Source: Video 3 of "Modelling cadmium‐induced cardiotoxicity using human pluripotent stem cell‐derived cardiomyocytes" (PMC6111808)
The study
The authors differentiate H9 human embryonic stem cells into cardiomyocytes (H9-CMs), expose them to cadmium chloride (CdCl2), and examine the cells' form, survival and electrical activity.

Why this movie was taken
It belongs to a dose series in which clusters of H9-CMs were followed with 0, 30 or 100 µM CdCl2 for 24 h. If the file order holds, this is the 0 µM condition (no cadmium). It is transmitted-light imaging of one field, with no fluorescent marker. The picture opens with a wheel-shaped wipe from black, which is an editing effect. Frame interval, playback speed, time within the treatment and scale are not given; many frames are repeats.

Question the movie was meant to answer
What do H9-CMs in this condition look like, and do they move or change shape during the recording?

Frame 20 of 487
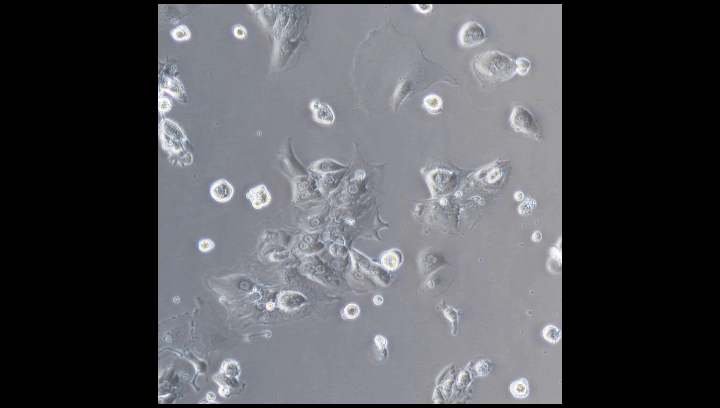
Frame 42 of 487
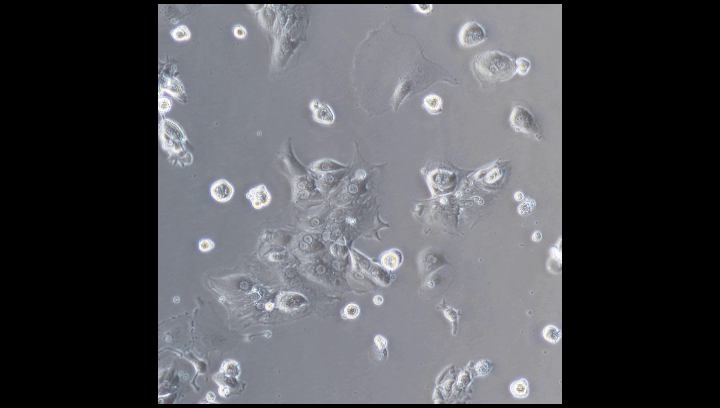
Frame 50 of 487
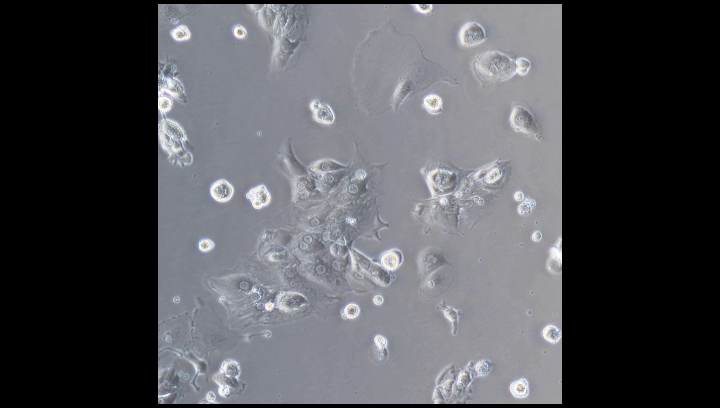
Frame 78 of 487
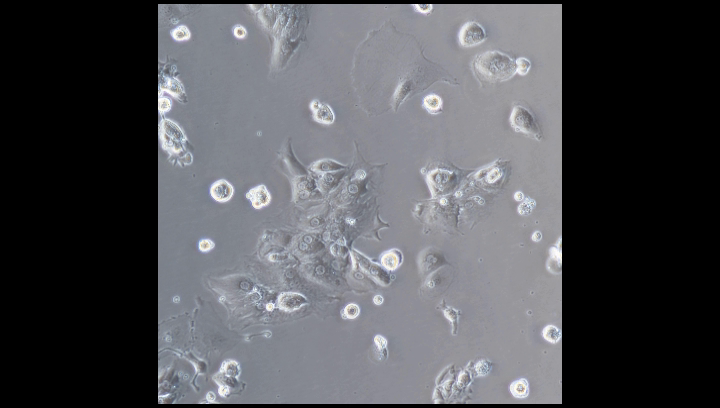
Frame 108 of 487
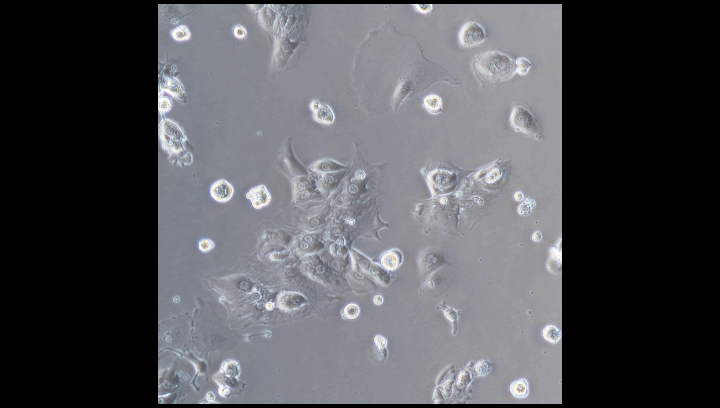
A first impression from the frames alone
Two apparently separate cells share one fast rhythm across a visible gap. Both cells shorten every 42-43 frames throughout the movie, and the half-rounded cell is usually slightly ahead (near frames 46, 89, 126 and 173). All larger groups keep other intervals and drift, so this shared timing is the exception. A thin process invisible in transmitted light could carry gap junctions, or each cell could feel the other's pull through the dish. In other work, substrate deformation has been reported to pace nearby cardiomyocytes. A consistent leader would suggest one cell drives the other. It is also possible that only one cell beats actively and displaces the other.

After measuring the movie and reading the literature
Two neighbouring heart cells beat in step
Two neighbouring stem-cell-derived heart cells with a small visible gap between them kept one rate and a steady offset for all 11 recorded beats, but a pair much farther apart in the same picture matched even more tightly, so coupling is plausible and not shown.

Heart muscle cells that touch form junctions and beat together; scattered single cells usually keep their own time. The first reader saw two scattered cells, apparently not touching, that beat together, and proposed that one drives the other.

What is untested comes first. Whether the cells are coupled needs calcium imaging, a junction blocker, a membrane dye or a longer recording; none exists here. The one statistical test available went against coupling: 2 of 91 object pairs in the field are this tightly matched, and simulated uncoupled cells give 1.2-2.0. The tighter of the two is a pair of round cells 115 px apart.

What is seen holds. In one pair, in one movie, the oval and half-round cells each beat 11 times, at 42.51±0.14 and 42.49±0.15 frames. At half-height the half-round cell is first in 11 of 11 beats, by 4.2±1.35 frames, without drift. Both shrink toward their own centres, so neither is simply dragged. Other objects in the same pictures beat at 39 to 108 frames, and no picture repeats, which speaks against an editing artefact. The gap is at background brightness and shows no periodic motion.

The leader is not shown to be a driver. At 10% of full motion both cells start in the same picture in 7 of 11 beats, and the lead grows as the threshold rises, as expected if the half-round cell simply contracts faster.

I still lean to ordinary coupling through an unseen thin contact (about 55%, inferred), because this is the closest pair of all and a match this tight in one given pair is expected in only 1.3-2.2% of cases. But it was chosen after the match was noticed, so coincidence stays at about 37%. Pull through the dish is unlikely.

It did not repeat: 0 of 4 other movies, with only s004 testable (0 of 21 pairs). The source paper says nothing about timing between cells (figures). File order suggests this is Video 2, digested cells.

Two heart cells falling into step after contact is long known (PMC517946), as is synchrony through fibroblasts (PMC3123623) and, on soft gels, without contact (cited in PMC5797104). What remains new is at most one human pair with no visible contact, cause unknown.

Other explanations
1. Coincidence of two independent cells with similar rates (about 37%). For: uncoupled simulations yield 1.2-2.0 such pairs per field, as many as seen; cellN-roundM, 89 px between edges, is tighter; b225-rnd250, 186 px apart, have periods 39.4 and 39.7 (lag sd 3.2 frames). Against: it would have to fall on the closest pair. If both cells had the paper's control beat variability (about 55 ms, 1.67 frames IF playback is 30 per second and real time, which is not stated), a lag this steady would occur in 1.8% of cases even with identical mean rates; at half that variability, in 32%. True variability is not resolved.
2. Pull transmitted through the dish or its coating (about 5%). For: reported on elastic gel (as cited in PMC5797104). Against: no periodic motion in the gap or nearby background; the surface is presumably rigid (inferred; vessel not stated); neighbours b225-bottomL and oval-roundM (edges 25 and 23 px apart) drift freely by 2.7 and 2.5 cycles.
3. One cell merely displaced by the other (about 2%). Against: both contract toward their own centres.
4. Editing or compression artefact (about 1%). Against: other objects in the same pictures keep other periods and nothing repeats.

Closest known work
Nearest opened: PMC517946: two isolated, independently beating rat heart cells make contact through a microchannel and beat in step about 90 min later, one stopping and then following. Same: two-cell synchrony. Differs: contact was seen, rat cells, the locking process was recorded. Left as new here: at most one human pair with no visible contact, mechanism untested.
PMC5797104 (opened): theory; says Nitsan et al. saw neonatal heart cells about 100 µm apart on elastic gel synchronise without contact, and cites synchrony across fibroblasts up to 300 µm. Differs: soft gel, controlled probe. Nitsan et al. itself was not opened.
PMC3123623 (opened): heart cells joined by fibroblasts synchronise, sometimes losing and regaining it. Differs: visible connecting cells.
PMC8178324 (opened): mouse and hES-derived clusters synchronise after attachment and differ after separation. Differs: attached clusters.
PMC7648847 (opened): membrane nanotubes between heart cells carry material; the passage read gave no beat timing.

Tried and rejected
Looped or spliced frames (no repeats). Passive drag of one cell (inward motion in both). Visible bridge (averaged and contrast-stretched images, profiles; checks: none; sub-resolution processes not excluded). Dish motion in the gap (none). Leader as driver (depends on threshold). Pair as the only shared timing (cellN-roundM tighter at all three thresholds). More locked pairs than chance (no). Beat-to-beat interval correlation of 0.67 as proof (n=10, limited by the picture interval). The large spread cell beside the pair gave no usable rhythm.

